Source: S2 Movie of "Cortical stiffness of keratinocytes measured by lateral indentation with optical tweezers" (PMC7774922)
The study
The authors push a bead held in optical tweezers gently into the side of cultured human keratinocytes to measure the stiffness of the cell cortex. They compare an immortalized wild type line (NEB1), an immortalized keratin 14 mutant line (KEB7) and primary wild type cells (NHEK2).

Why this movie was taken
The bead can only be pushed against an upright side of the cell without lamellipodia, and leading and trailing edges of migrating keratinocytes can differ mechanically, so the authors recorded how typical cells behave over hours. The caption says this is a typical NEB1 cell. Grey-level transmitted light, one panel; no fluorescent marker is mentioned, and the contrast method is not stated for this movie (the bright halo suggests phase contrast). No indentation is described for this recording. 60 frames over 3 h, so about 3 min per frame if evenly spaced; no clock is printed. Scale bar 25 µm. The other objects in the field are not identified.

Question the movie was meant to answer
What do the position and shape of a typical cell do over 3 h, and does it migrate?

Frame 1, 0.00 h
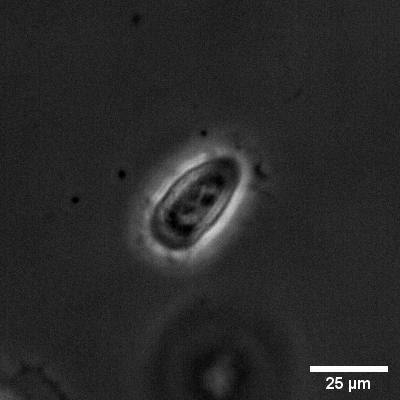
This NEB1 keratinocyte has no neighbour touching it; the nearest other object, probably a cell with a ruffled edge, lies more than 50 µm away. Without junctions, its outline depends on its own cortex and adhesions. In epithelial cells generally, a thin actomyosin cortex under the membrane generates tension, keratin filaments (keratin 5/14 in basal cells) span the cytoplasm and add mechanical resistance, and integrin adhesions anchor the cell. To migrate, a keratinocyte usually breaks symmetry: actin polymerisation pushes out a flat lamellipodium at the front while myosin contraction retracts the rear. The recording asks whether a typical cell does this over 3 h, because a bead pressed sideways needs an upright flank, and front and rear may differ in stiffness.

At the start the cell is compact and elongated, about 35 by 18 µm, with smooth, convex sides. The strong halo hugging its border, likely a phase-contrast effect, fits a thick body with steep flanks. No broad lamellipodium is obvious, but a small patch of phase-dense flecks about 5 µm beyond one end could be ruffles on a thin lamella, or debris. Phase-dense material is concentrated along the middle, probably nucleus with nucleoli and surrounding organelles, though a single unlabelled frame cannot separate them. The outline of the two ends is similar, so elongation gives an axis but not yet a direction of travel. The cell may be stably adherent, still spreading, or between bouts of migration; only later frames can distinguish these.

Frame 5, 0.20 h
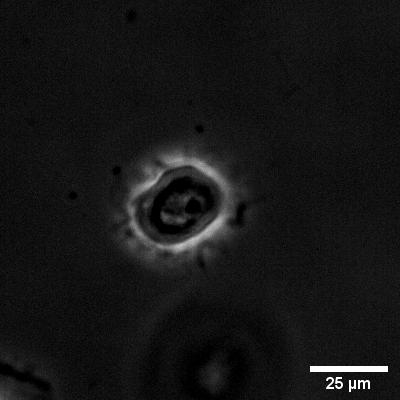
Within about 12 minutes the keratinocyte gives up its elongated shape, so that first outline was transient rather than a stable adherent form. The cell body shortens mainly during the first 6 minutes, as its tapered end draws in and the flanks widen. It then becomes angular and slightly indented, about 30 by 22 µm. Myosin-driven contraction with local loss of adhesion would probably do this, letting cortical tension round up the body.

Short phase-dense streaks now come and go a few micrometres outside the thick body, on several sides. These are probably membrane ruffles at the rim of a thin lamella, although retraction fibres are possible. My earlier smooth border may therefore mark only the thick body.

Relative to nearby debris, the body has shifted about 5 µm away from the retracted end. Shape change contributes to this, so it is not yet directed migration. Inside, a dense ring surrounds a paler region with one dark spot, probably nucleus and nucleolus, though focus also changed.

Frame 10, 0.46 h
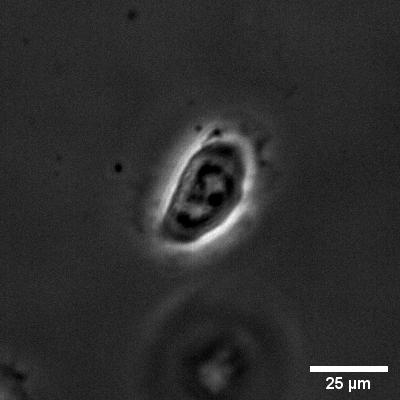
The keratinocyte now polarises and its body begins to travel. Measured against fixed debris, the spot I took as a nucleolus moves about 7 µm in 16 minutes, roughly 0.5 µm/min. That is harder to explain by rounding alone, so it supports real translocation more strongly than the earlier shift did.

Ruffles come first: by 0.25 to 0.31 h they gather along the side toward which the body moves, with a smaller patch on the opposite side that soon fades. From about 0.36 h the trailing flank straightens and withdraws, and the body re-elongates to about 36 by 20 µm along a steeper, oblique axis. Actin-driven protrusion ahead and myosin contraction with adhesion release behind would probably produce this order, although the lamella itself is barely visible.

The dense ring stretches with the body and opens into clumps, probably as perinuclear organelles redistribute or the cell flattens. The straight flank now lacks obvious ruffles, yet it is retracting, so a smooth side need not be mechanically quiet.

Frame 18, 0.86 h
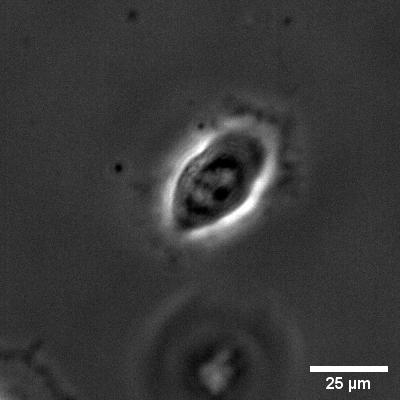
The keratinocyte keeps its polarity but slows down. The putative nucleolus moves only 2 to 3 µm in 24 minutes, about 0.1 µm/min, toward the same side as before, so the earlier 0.5 µm/min was a burst rather than a steady pace.

Protrusion continues despite this. Ruffles form a broad arc around the leading end by 0.66 h and persist, shifting in detail, up to about 7 µm beyond the thick body, which strengthens the case for a thin lamella there. Smaller ruffles also appear at the trailing flank and tip around 0.66 h and then weaken, so protrusion is biased forward rather than confined to the front.

The body turns its long axis further toward the ruffled side, narrows near 0.66 h, then widens to about 39 by 23 µm. Cytoplasm with fewer dense organelles enlarges between the nuclear region and the front while the rear tip tapers. Probably the front fills faster than rear adhesions release, leaving the nucleus lagging.

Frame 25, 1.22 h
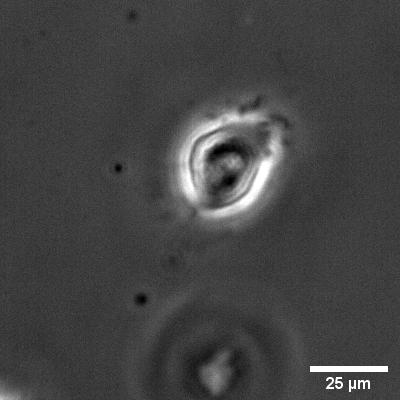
The keratinocyte now releases its rear, and the nuclear region catches up with the front. At first the tail stays put: one flank becomes concave by 0.97 h and the putative nucleolus makes no forward progress, while the front keeps ruffling. Between 1.02 and 1.12 h the narrow tail collapses into the body, leaving an angular rear that rounds up by 1.22 h. Only then does the putative nucleolus advance, about 5 µm in 6 minutes, as fast as the earlier burst or faster. This order supports my guess that rear adhesions were holding the cell back; myosin contraction probably broke or disassembled them.

The body shortens to roughly 33 by 24 µm. Fringes now follow its flanks and rear, probably because retracted cytoplasm makes those sides thicker and steeper. At the leading corner, ruffles thicken into dark folds beyond a greyer, probably thinner edge. Faint marks behind the cell may be retraction fibres. The cell thus migrates in stretch-and-release cycles.

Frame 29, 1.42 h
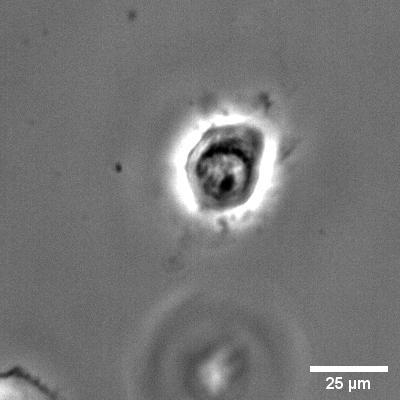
The keratinocyte pauses after releasing its rear, and its protrusive activity becomes less polarised. Measured against a particle that stays put, the putative nucleolus makes no forward progress over 12 minutes and ends about 1 µm back, so tail release did not start a sustained run. The leading corner draws in at 1.27 h, then pushes out again by 1.32 h.

Ruffles, still thickest at that corner, then appear along one flank at 1.32 h, and beside the former rear at 1.37 and 1.42 h. Short-lived spikes or folds also rise from the opposite front flank. Actin assembly is probably escaping its bias to one side, perhaps because losing the stretched tail lowered front–rear tension; no marker tests this.

The dense ring around the putative nucleus looks sharper at 1.42 h, but focus and illumination changed too, so neither that nor the broader halo shows thickening. The other ruffled object, probably a cell, has drawn back and then returned at the edge of the field, but stays roughly 70 µm behind; contact is not involved.

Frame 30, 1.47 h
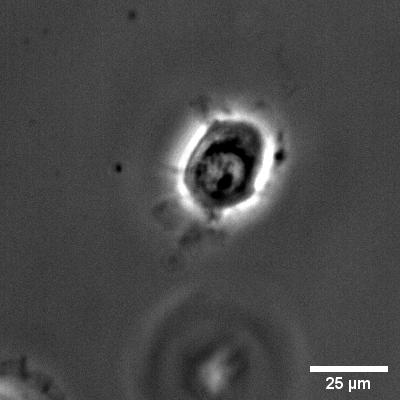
The keratinocyte stays in place while its protrusive activity shifts further toward the former rear, which strengthens the view that polarity is weakening and may be about to reverse. Against the fixed particle, the putative nucleolus moves less than 1 µm in 3 minutes, so no new direction of travel is established.

At the old leading corner the thick ruffle fades to a faint trace and the body rounds off. Beyond the former rear, broad dense patches now reach about 10 µm from the thick body, where only smaller marks were visible before, and the body tapers toward them. Actin assembly is probably extending a thin lamella there, although its edge is not resolved. Smaller ruffles persist on the opposite side, and a compact dark spot beside one flank could be a folded ruffle or adhering debris.

Both long flanks straighten, perhaps under cortical tension between these protrusive ends. The perinuclear ring stays darker than at 1.37 h although the illumination is back near its level then; because a small focus change at 1.42 h persists, this does not show organelle condensation.

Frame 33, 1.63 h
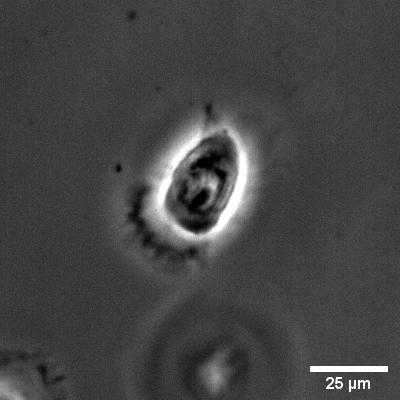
The keratinocyte reverses its direction of migration: the former rear becomes the front, confirming the reversal suspected at 1.47 h. Protrusion leads. By 1.53 h cytoplasm fills toward the new lamella while the putative nucleolus shifts only about 1 µm; it then moves roughly 4 µm in each 3-minute step, about 1.4 µm/min and the fastest sustained travel so far.

The scattered patches merge into a thick ruffle by 1.58 h, then a broad arc about 10 µm ahead of the thick body. Actin assembly is probably now concentrated along one lamella. The old front withdraws and narrows into a tapered rear, leaving a short dark streak that could be a retraction fibre or a last ruffle. The nuclear region keeps up, so the new rear is probably weakly anchored, unlike the earlier stretched tail.

The flank spikes disappear, and the dark spot beside that flank does not stay put, which favours a ruffle over fixed debris.

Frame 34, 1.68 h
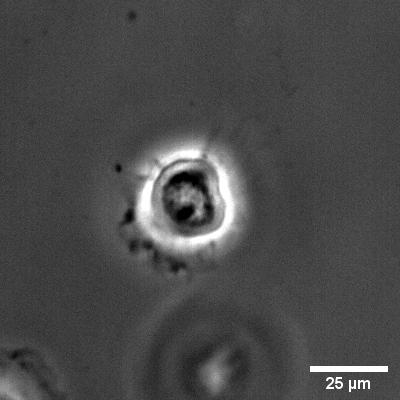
The keratinocyte retracts its new rear almost completely and rounds up while still travelling in the reversed direction. The tapered rear withdraws about 9 µm in 3 minutes, whereas the front of the thick body advances only 1 to 4 µm, so the body shortens from about 34 by 21 µm to about 25 by 23 µm. Against the fixed particle, the putative nucleolus moves 6 to 7 µm, roughly 2 µm/min and the fastest step so far. This supports weak rear anchorage: contraction probably sweeps the nuclear region forward.

The dark streak behind the cell disappears, favouring a last ruffle or a short-lived fibre. Ahead, the continuous ruffle breaks into clumps up to about 10 µm from the body, so protrusion persists but is less even.

Dense organelles gather into a compact ring, leaving a paler peripheral rim. The smaller footprint suggests thickening. The nucleolus-like spot persists, arguing against mitotic rounding.

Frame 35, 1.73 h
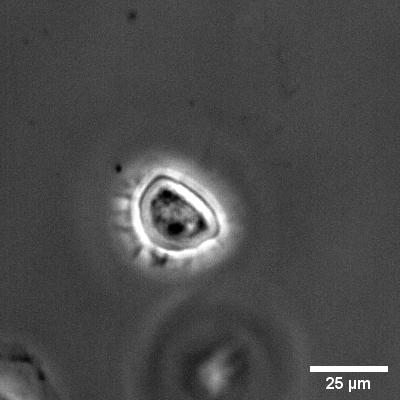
The keratinocyte keeps travelling in the reversed direction, and its rounding was a brief step in rear retraction. Against the fixed particle, the putative nucleolus moves another 6 to 7 µm in 3 minutes, as fast as in the previous step.

The rear again moves further than the front: its old rear corner collapses by roughly 14 µm into a straight, smooth flank, while the front of the thick body advances about 4 µm. The cell becomes a convex-fronted wedge of about 27 by 18 µm, its long axis now across the direction of travel. Tensioned actomyosin along the rear probably straightens that flank, as in other crescent-shaped migrating cells, but nothing here labels myosin.

Ahead, most dense clumps give way to fine radial ribs spread around a broader arc. These could be microspikes or lamellar folds strained between adhesions. The outermost ruffles barely advance, so the body is catching up with its lamella.

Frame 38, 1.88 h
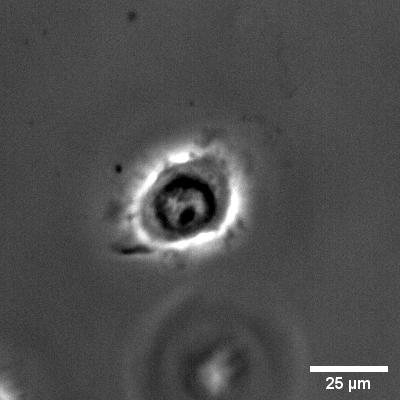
The keratinocyte ends its reversed run and turns back toward the side it had just retracted, so the reversal lasted only about 15 to 20 minutes. Against the fixed particle, the putative nucleolus nearly stalls by 1.78 h, drifting about 1 µm, then moves backward 2 to 3 µm per step, about 5 µm in all.

Protrusion again changes first. At 1.78 h long folds or ribs still fan out from the front, but new ones appear at the opposite end. The old front ruffles then thin out, leaving one streak about 10 µm long, possibly a residual fold or retraction fibre. Meanwhile grey cytoplasm fills a blunt corner toward the former rear, with faint ruffles beyond it.

The body enlarges from about 27 by 18 µm to roughly 35 by 25 µm and loses its inner border fringe, probably because it respreads and flattens, though focus may contribute. Actin assembly is probably switching ends with little lasting polarity. The smooth rear flank was therefore temporary.

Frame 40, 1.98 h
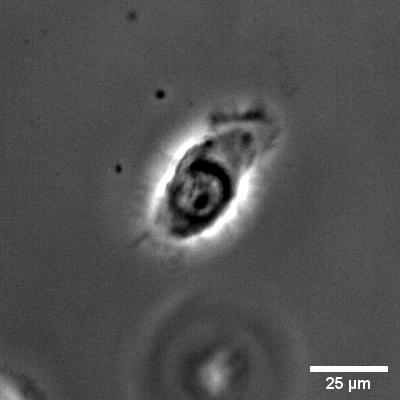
The keratinocyte repolarises toward the end it had retracted, so its turn back at 1.88 h has become a directed run. Against the fixed particle, the putative nucleolus moves 3 to 4 µm in each 3-minute step, about 1.1 µm/min.

For one frame both ends compete: at 1.93 h ruffles thicken at the new front, while the opposite end still carries dense patches. By 1.98 h those patches are gone, leaving one thin line along the cell's axis, possibly a retraction fibre. The streak I suggested might be a retraction fibre gave way to a blunt patch, which favours a membrane fold.

The body stretches to about 43 by 21 µm as cytoplasm fills toward a ruffle about 17 µm wide. The front now shows a grey rim with little halo, which fits a thin lamella, while the flanks stay bright and probably steep. Dense organelles trail into the rear, and the ring opens on one side. Actin assembly has probably settled at one end, while residual rear adhesion stretches the body again.

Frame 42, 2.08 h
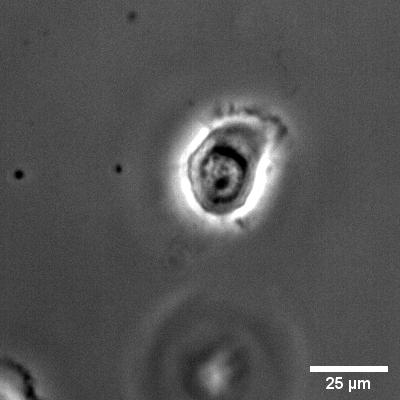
The keratinocyte continues its run and again releases its rear, repeating the stretch-and-release cycle in this direction. Against the fixed particle, the putative nucleolus moves about 4 µm in each 3-minute step, roughly 1.4 µm/min. The tapered rear comes forward only about 5 µm by 2.03 h, then about 11 µm more by 2.08 h. The front of the thick body barely advances, so the cell shortens from about 43 by 21 to 31 by 23 µm. Residual rear adhesions probably gave way to contraction, though this time the nuclear region was already moving before the main release.

Ruffling persists but is redistributed: the wide fold concentrates at the leading corner, then spreads into a beaded arc close to the body. A bright fringe replaces the grey front rim, probably because the cytoplasm there thickened. Dense organelles leave the former tail and stay mainly as a crescent on the leading side of the nucleus. The thin axial line behind the cell has gone, consistent with a detached retraction fibre.

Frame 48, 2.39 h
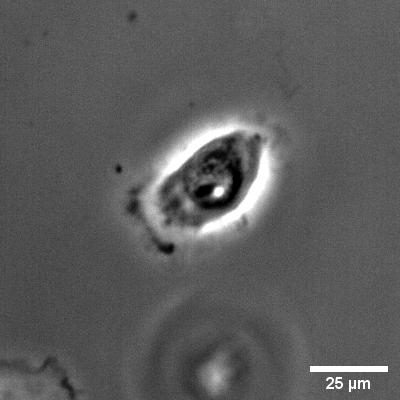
The keratinocyte stalls after releasing its rear, then reverses again, with a new front forming at the end it had just retracted. Against the fixed particle, the putative nucleolus moves only 1 to 2 µm until 2.24 h, while the body stays rounded. The old front ruffle thins to radial spikes and folds, so tail release again precedes loss of polarity.

Protrusion leads. By 2.29 h a thin, lobed lamella reaches about 10 µm beyond the former rear, while folds persist opposite. Cytoplasm then fills toward it, and by 2.39 h a ruffled arc fronts a body stretched to about 41 by 22 µm, with an angular tail. The putative nucleolus follows at only about 0.5 µm/min; probably the tail still adheres. The dense crescent has shifted around the nuclear region, so organelle movement or nuclear rotation may contribute.

A bright area beside the nucleolus is diffuse and crescent-like from 2.14 h and becomes a compact, round spot by 2.34 h. A swelling vacuole or a focus effect could explain it. The other probable cell remains about 50 µm away, so contact did not cause the turn.

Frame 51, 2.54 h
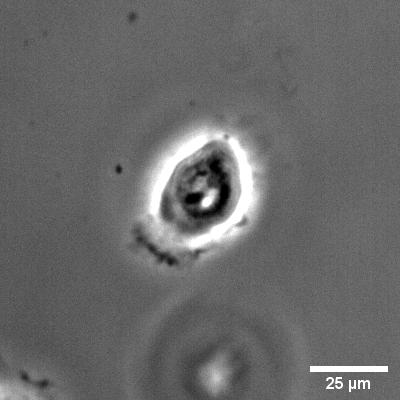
The keratinocyte releases its rear once more, and the nuclear region catches up before stalling. Against the fixed particle, the putative nucleolus moves about 1.5 µm and then about 3.5 µm in successive 3-minute steps, but less than 1 µm in the last. The tail's main collapse falls between 2.44 and 2.49 h, alongside the fastest nuclear step, which supports residual rear adhesion as the brake. The thick body's front makes no net advance, so the body shortens from about 41 by 22 to 31 by 22 µm and its axis turns.

Protrusion outlasts this contraction. Ruffles fragment, then gather by 2.54 h into a line about 10 µm beyond the body, shifted around the front; actin assembly is probably steering the lamella sideways. Steep, haloed borders now surround the flanks and rear, while a pale, probably thin zone opens toward the ruffles.

The bright spot travels with the putative nucleolus, making a passing focus fluctuation less likely; a vacuole remains possible.

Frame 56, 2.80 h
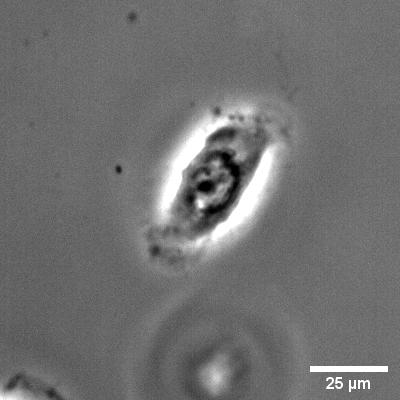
The keratinocyte becomes bipolar: it builds a second protrusive end where it last retracted and is drawn out between two competing fronts. My suggestion that the lamella was steering sideways was not borne out. Small ruffles appear at the former rear by 2.64 h and widen into a lobed, probably thin lamella by 2.69 to 2.75 h. The old front's ruffles break up and grow fainter but persist to 2.80 h.

Against the fixed particle, the putative nucleolus moves 5 to 6 µm toward the newer end in 16 minutes, about 0.35 µm/min, slower than the earlier runs. Another reversal is beginning, probably slowed by adhesion and actin assembly at the old front. The body lengthens from about 31 by 22 to 42 by 19 µm, and only the flanks keep a strong halo, fitting steep sides between flattened ends.

The dense ring loosens and the bright spot shrinks as the cell spreads, perhaps from flattening or a focus change; a vacuole remains possible.

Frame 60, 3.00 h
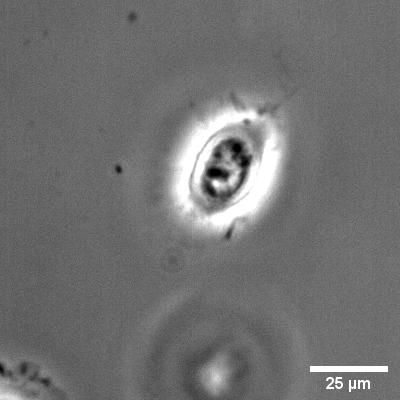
The keratinocyte resolves its bipolar state by releasing the older front, so the reversal goes forward, though without a fast run. That end's lobed lamella shrinks to a narrow fold by 2.85 h and is largely gone by 2.90 h. The body shortens from about 42 by 19 to 31 by 21 µm, while its leading edge barely advances. Against the fixed particle, the putative nucleolus moves 5 to 6 µm in 12 minutes, fastest as that end collapses, which supports residual adhesion as the brake.

A thick ruffle forms at the new front by 2.90 h, then breaks into spikes, and a short dark projection stands near the rear by 3.00 h. As before, release probably weakens polarity. The bright spot enlarges as the body contracts, so it may partly reflect thickness.

Over 3 h this cell migrates intermittently, stretching, releasing and reversing. Its steep, haloed flanks may suit a bead, but a given side can change from rear to front within minutes.

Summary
This NEB1 keratinocyte, touching no neighbour, moves by alternating protrusion, stretching and rear release. Actin assembly probably extends the thin, ruffled lamella, while myosin contraction and adhesion turnover retract the rear; neither was labelled. The cell first loses its elongated outline (by 0.20 h), then polarises and moves (0.46 h). It slows with its rear held back (0.86 h), and its tail collapses at 1.02–1.12 h. Protrusion then spreads around the cell, and it reverses (1.47–1.73 h) at up to about 2 µm/min, rounding briefly at 1.68 h. It turns back by 1.88 h and releases another tail at 2.08 h. It reverses again by 2.39 h, releases its rear at 2.44–2.49 h and stalls. It becomes bipolar by 2.80 h, before the older front gives way (by 2.90 h). New ruffles usually precede nuclear movement, and release often precedes weakened polarity. Each run was temporary.

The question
The cell moves constantly but does not migrate away. Against the fixed particle, the body centre is about 16 µm from its start at 1.22 h, back at the start at 1.68 h, about 9 µm beyond it on the other side at 1.73 h, about 16 µm away again at 2.08 h and about 15 µm away at 3.00 h. It never gets more than about 17 µm, half a body length, from where it began, although the putative nucleolus covers roughly 80 µm between turning points. Two companion recordings of typical NEB1 cells, captioned as showing no notable migration, contain body or nuclear shifts of about 16 to 31 µm, so this cell's displacement is within or just below that range. Thick-body length ranges from about 25 to 43 µm, with compact forms at 1.68 and 2.08 h and stretched forms at 1.98 and 2.80 h. For lateral indentation, the useful result is that position is nearly kept over hours while a given side can change from rear to front within minutes. Steep sides are inferred from halos, and stiffness was not measured.

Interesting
First, the cell shuttles along one axis: about 98% of the variance in body position lies on one line, some 26 µm long, with turns near 1.47, 1.8, 2.2 and 2.6 h. The shuttling is clear; a regular rhythm is uncertain. It could reflect competing protrusive ends or guidance by deposited matrix. Isolated MDCK cells on adhesive tracks or patterns reverse at the edge of their own deposited footprint (PMC8257581), and keratinocyte-deposited laminin-332 matrix holds keratinocytes strongly and slows them (PMC3341393). Tracking many cells longer, with laminin staining and fresh or pre-conditioned substrates, would separate these.

Second, tail release is followed by weaker polarity (1.22–1.47, 2.08–2.24 and 2.49–2.69 h); after the 1.68–1.73 h retraction the stall came one frame later, by 1.78 h. Lost front–rear tension may free protrusion elsewhere, as membrane tension suppresses secondary fronts in neutrophils (PMC4900667). I am moderately sure of the order but not the cause. Imaging actin, myosin and paxillin while cutting tails by laser would test it.

Third, a bright area beside the putative nucleolus is diffuse from 2.14 h, becomes a compact spot by 2.34 h and travels with it. It shrinks as the cell stretches toward 2.85 h and enlarges as the body contracts, yet it was also large in the stretched cell at 2.39–2.44 h, so thickness alone does not explain it. Large bright bodies persist beside the nucleus for 3 h in a companion NEB1 cell, which favours a vacuole or droplet. My confidence in its identity is low; a nuclear dye, an endosomal marker and z-stacks would resolve it.

